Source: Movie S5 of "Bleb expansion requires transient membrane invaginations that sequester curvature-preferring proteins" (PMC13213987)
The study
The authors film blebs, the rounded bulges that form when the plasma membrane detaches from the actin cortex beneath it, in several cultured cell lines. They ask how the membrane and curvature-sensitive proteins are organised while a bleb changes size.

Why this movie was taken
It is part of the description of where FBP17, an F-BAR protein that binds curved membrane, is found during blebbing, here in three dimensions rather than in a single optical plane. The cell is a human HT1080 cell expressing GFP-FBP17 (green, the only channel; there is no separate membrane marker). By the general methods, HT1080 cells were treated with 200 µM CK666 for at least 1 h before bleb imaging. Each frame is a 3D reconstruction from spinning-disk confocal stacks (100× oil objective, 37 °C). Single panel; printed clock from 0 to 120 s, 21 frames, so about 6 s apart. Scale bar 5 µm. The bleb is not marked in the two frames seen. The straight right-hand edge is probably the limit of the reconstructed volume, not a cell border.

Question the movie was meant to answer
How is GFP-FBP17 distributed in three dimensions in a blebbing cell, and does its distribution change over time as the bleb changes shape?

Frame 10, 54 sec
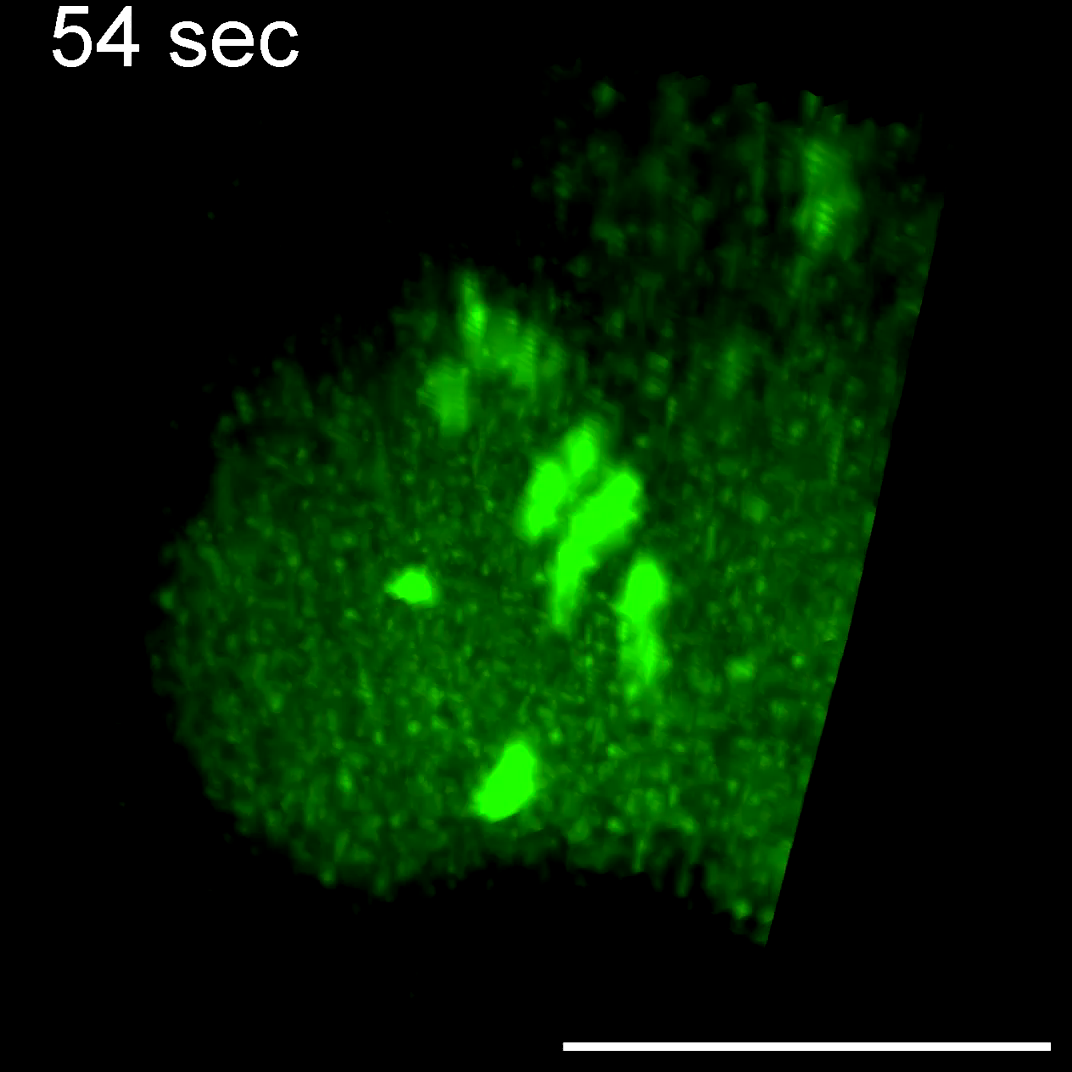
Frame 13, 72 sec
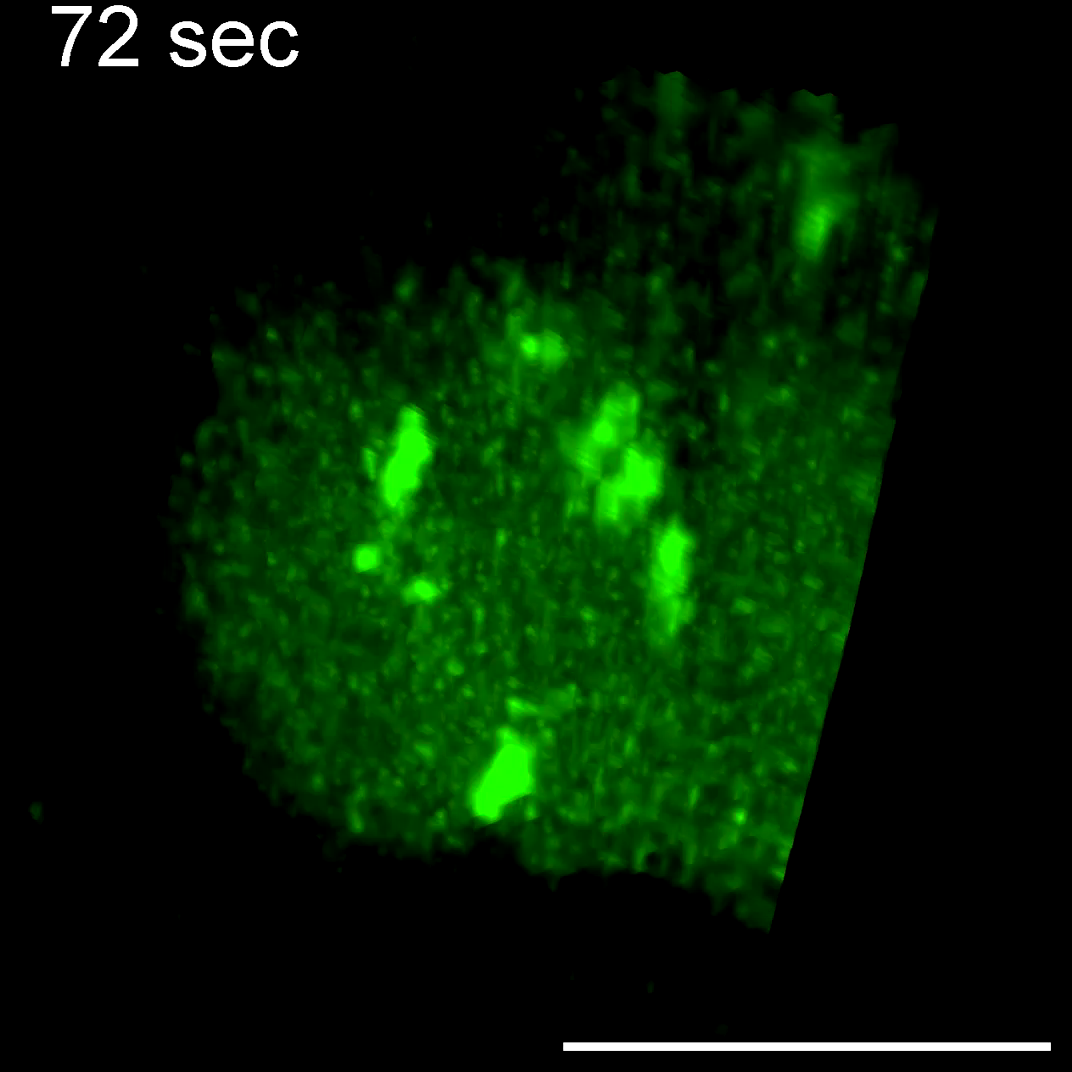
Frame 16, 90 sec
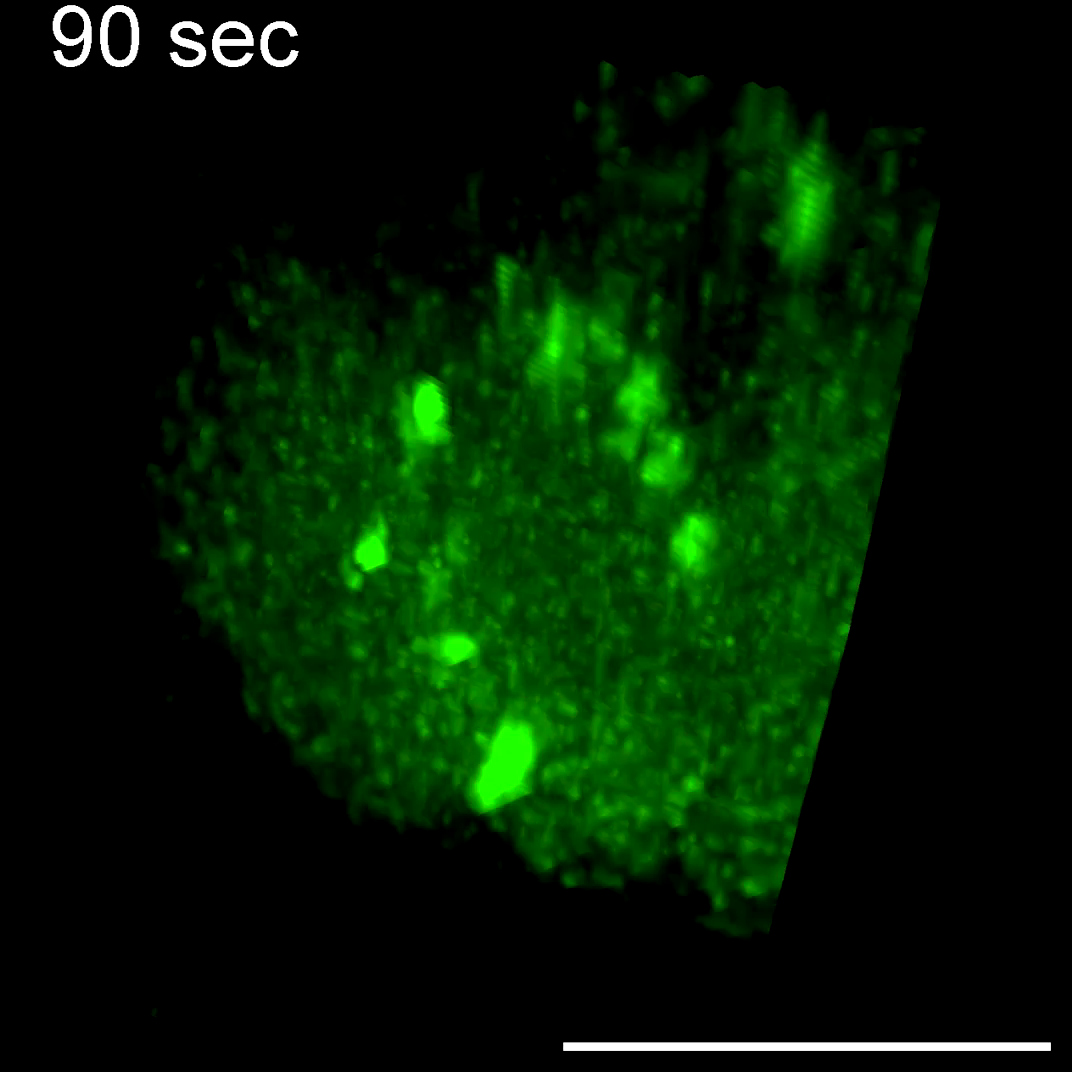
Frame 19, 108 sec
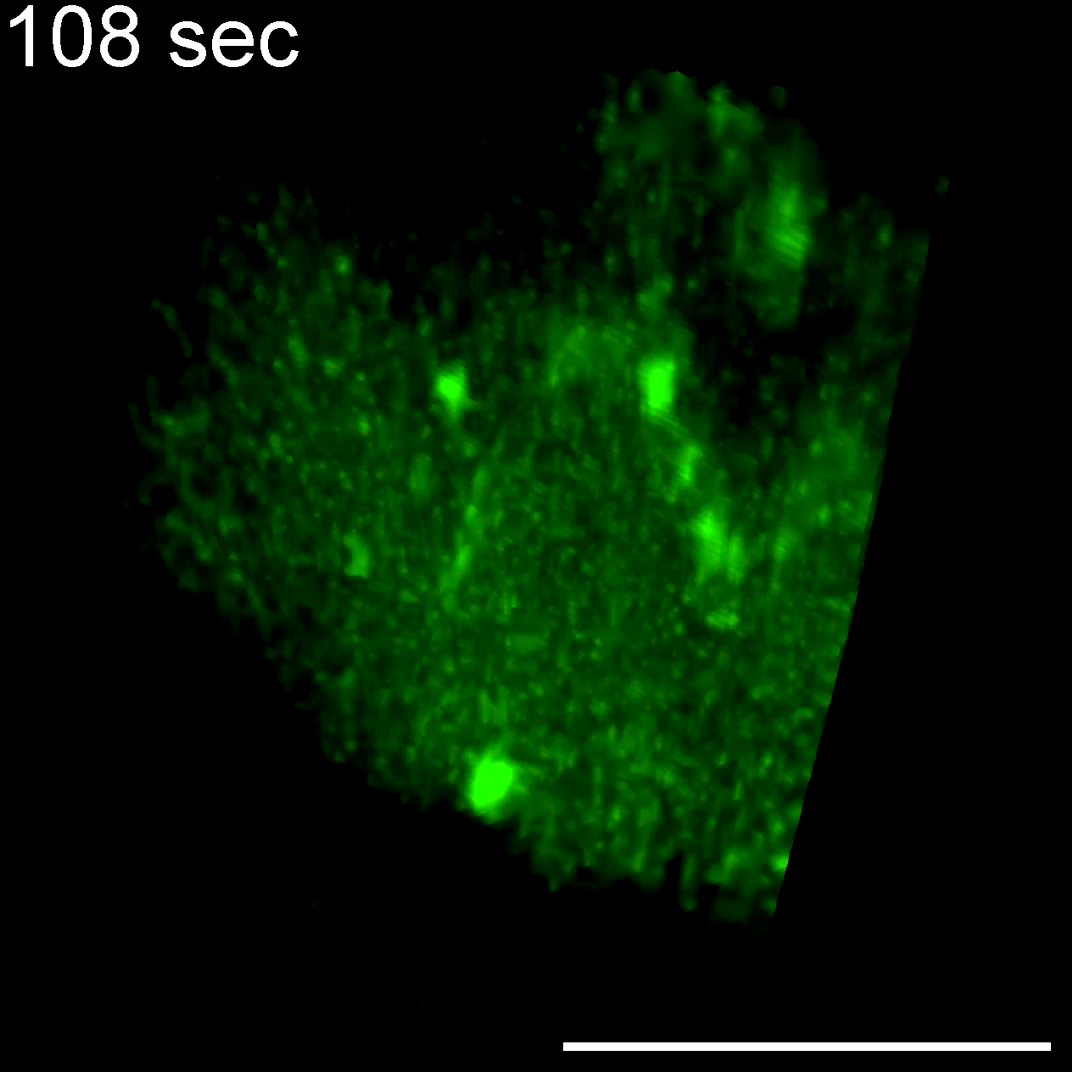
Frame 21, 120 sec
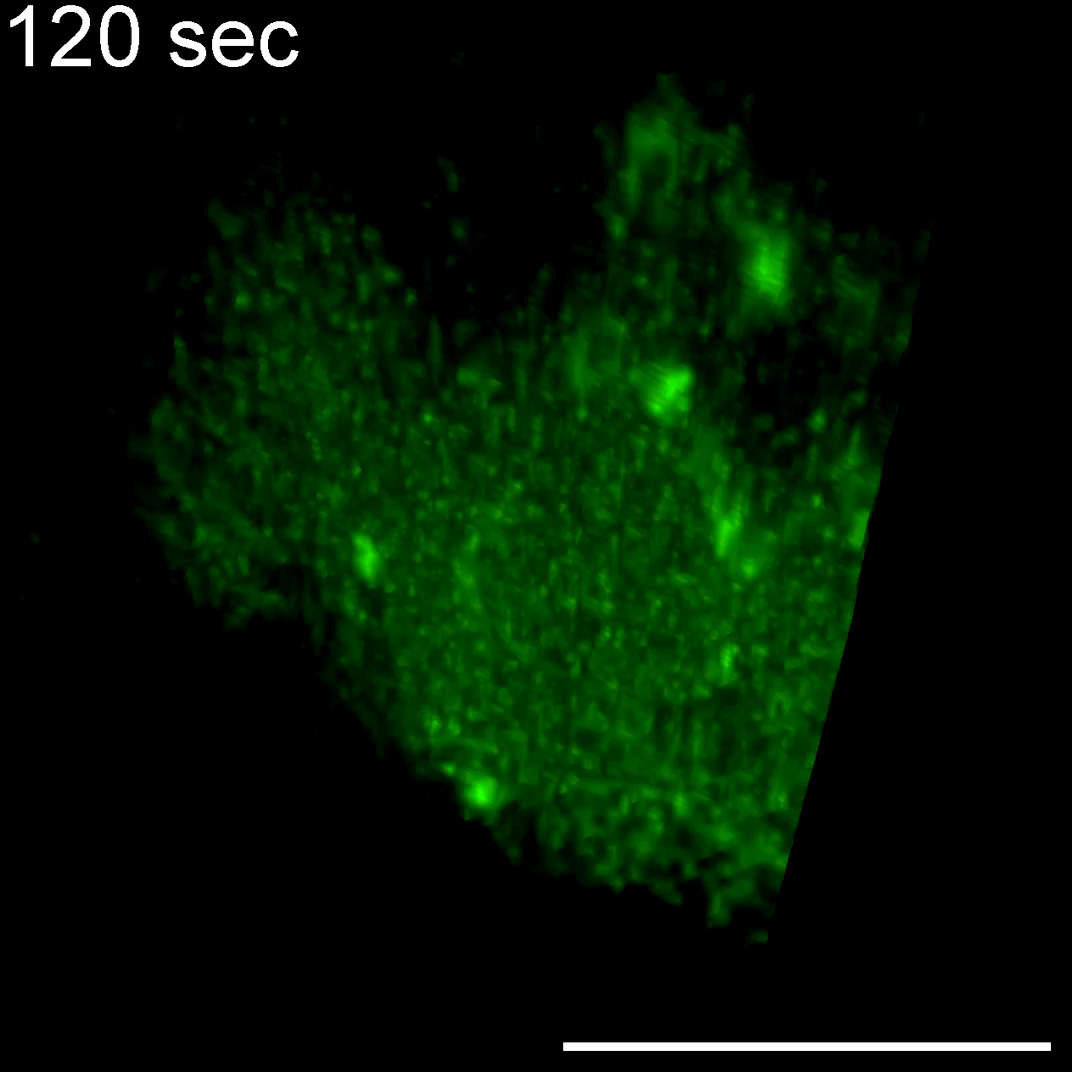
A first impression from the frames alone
FBP17 beads mark, up to 54 s ahead, the line where the retracting flank comes to rest. Seen: from 66 s a compact spot and the lower cluster lie well inside the bleb outline. The lower flank then sweeps toward them. At 120 s the lower cluster sits on the new margin and the notch lies about half a micrometre from the spot. By eye, this final margin runs close to the cell edge seen at 0 s, and the arc's beads lie roughly 0-1 µm inside that old edge. Inference: the arc may follow the original cell boundary, for example the remnant of the old cortex or an attachment line, where membrane folds and later re-anchors. This gives the second arc an origin that the notes do not offer. Alternative: the margin stops there because that is the geometrical base, and FBP17 is a passive marker.

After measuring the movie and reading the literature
Bleb-base spots do not mark where retraction stops
In this one filmed bleb, the bright FBP17 spots fit the known membrane folds at the bleb's base; only one of about five ends up on the cell's new outline, and as a group they do not predict where that outline will be.

When a bleb swells, the membrane lifts off the actin cortex and the old cell boundary is left as the base of the bulge. The reader saw FBP17 spots inside the shrinking bleb that seemed to trace where its flank would rest, and guessed that this line was the old boundary. The predictive half fails; the other half is largely the paper's own point.

The arc does not predict the final margin. Of 22 bead detections at 66-90 s, none lies within 0.3 µm of the 120 s outline at the default threshold, where random points give 21%; mean distance is the same as random, 0.84 against 0.83 µm. One of about five bead sites, the lower cluster, ends near the margin. The flank between beads is still moving when the film ends, so rest is not shown. The fit to the 0 s outline is only slightly better than chance, and shifting the bead pattern about the bleb fits as well roughly half the time.

What is seen is narrower. From 30 to 102 s the lower cluster stays within 0.17 µm of the original edge while the margin closes in. On the ray through its final position the margin levels off for the last 30 s. The final lower flank lies about 0.2 µm outside the 0 s edge.

Single-plane movies avoid the projection problem. In S6, 11 of 20 FBP17 detections lie within 0.5 µm of the pre-bleb edge (random 34%) and in S10 3 of 6 (random 25%); S3 shows no such excess (5 of 25, random 27%). Against the final edge, 7 of 51 lie within 0.3 µm, about the random rate. In S1 membrane dots sit on the old line. These blebs may not have fully retracted.

The source paper draws Movie S5 with invaginations on a dotted bleb-base ellipse. It shows, in Ba/F3 cells, that they lie beside residual cortex at the original cell boundary, and suggests that membrane–cortex attachment nucleates them. I found no comparison with the final margin there.

I therefore read the second arc as another part of the base ring seen through the bleb (about 0.8). That is an inference: no z position, membrane or actin marker exists for this bleb. Some beads may be fragments or lie on the dome, since one drifts by more than a micrometre. Pinning of the membrane by FBP17 sites is untested and rests on one cluster at the neck, where geometry predicts the same stop. Deciding it needs the stacks, a membrane marker and many blebs.

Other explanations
1. FBP17 sites pin the returning membrane (the strong reading). For: the margin near the lower cluster levels off at 90-120 s while flank between beads still moves. Against: that cluster is at the neck, where geometry stops a margin anyway; 0 of 22 detections at 66-90 s lie within 0.3 µm of the final margin; 7 of 51 in other movies, about the random rate. FBP17 at SBIs exchanges within seconds in the paper's FRAP (Fig. 4B), which fits a marker more easily than a fixed anchor, though it does not rule out pinning by the fold itself. About 0.05.

2. Some beads lie on the dome or are detached fragments overlapping the base in projection. For: the upper bead drifts more than 1 µm; SBIs fragment (Fig. S1G,H); S10 shows late FBP17 spots on the retracting bleb, and S6 one spot outside the old edge in its last frame. Against: lower cluster and spot B stay on or near the old edge for tens of seconds. About 0.3 for at least one bead; compatible with the best explanation for the rest.

3. Chance alignment of projected spots with an outline. For: null tests. Against: lower cluster's long stay; S6 and S10. About 0.15 for the arc as a whole.

4. Stage drift or rendering. Against: the early lower-edge spot is unmoved between 0 and 6 s, and the cell-body margin away from the bleb overlays between 0 and 120 s. Below 0.05.

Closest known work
PMC13213987 (source, opened): same cell and movie; SBIs at the bleb base beside residual cortex at the original cell boundary. Left over: a test of where the retracted margin lands, which came out negative here.

PMC4632591 (opened, keyword passages): model of retraction in which a new cortex forms under the bleb membrane and pulls it back, with the old cortex drawn as the pre-bleb outline. No FBP17 or invaginations in the passages read.

PMC7817837 (opened by keyword, no matching passages; abstract read): cortex reassembly in retracting blebs.

PMC13083957 (opened by keyword): CaMKII in expanding blebs; no FBP17 or invagination passage found.

PMC12699424 (abstract only): old cortex degraded as a new one forms.

PMC6925243 (abstract only): FBP17 recruited to caveolae, tension buffering; not blebs.

Nothing positive is left as new.

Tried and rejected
- Beads against final margin, with random points and rigid shifts: no preference; weak preference for the old edge.
- Four outline thresholds: same conclusion.
- Rays to see whether the flank stops: only near the lower cluster.
- Single-plane movies against a random-point null at two thresholds: old edge favoured in S6 and S10, unclear in S3; final edge not favoured. S3 is the least bad case for the final-edge claim (5/25 and 4/25 against 0.15-0.16, with 2-5 spots outside that edge). S10 has only 6 detections, and its reference frame contains an earlier bleb.
- Earlier S3 detections included a scale-bar corner at (26,130); masked in a check.
- S1: bar is 2 µm in the movie legend but 5 µm in Fig. 1B, so kept in pixels.
- The other blebs may not have finished retracting when their films end, so the final-edge test is incomplete.
- The distance method does recover the lower cluster on the old edge, so it can find a real case.

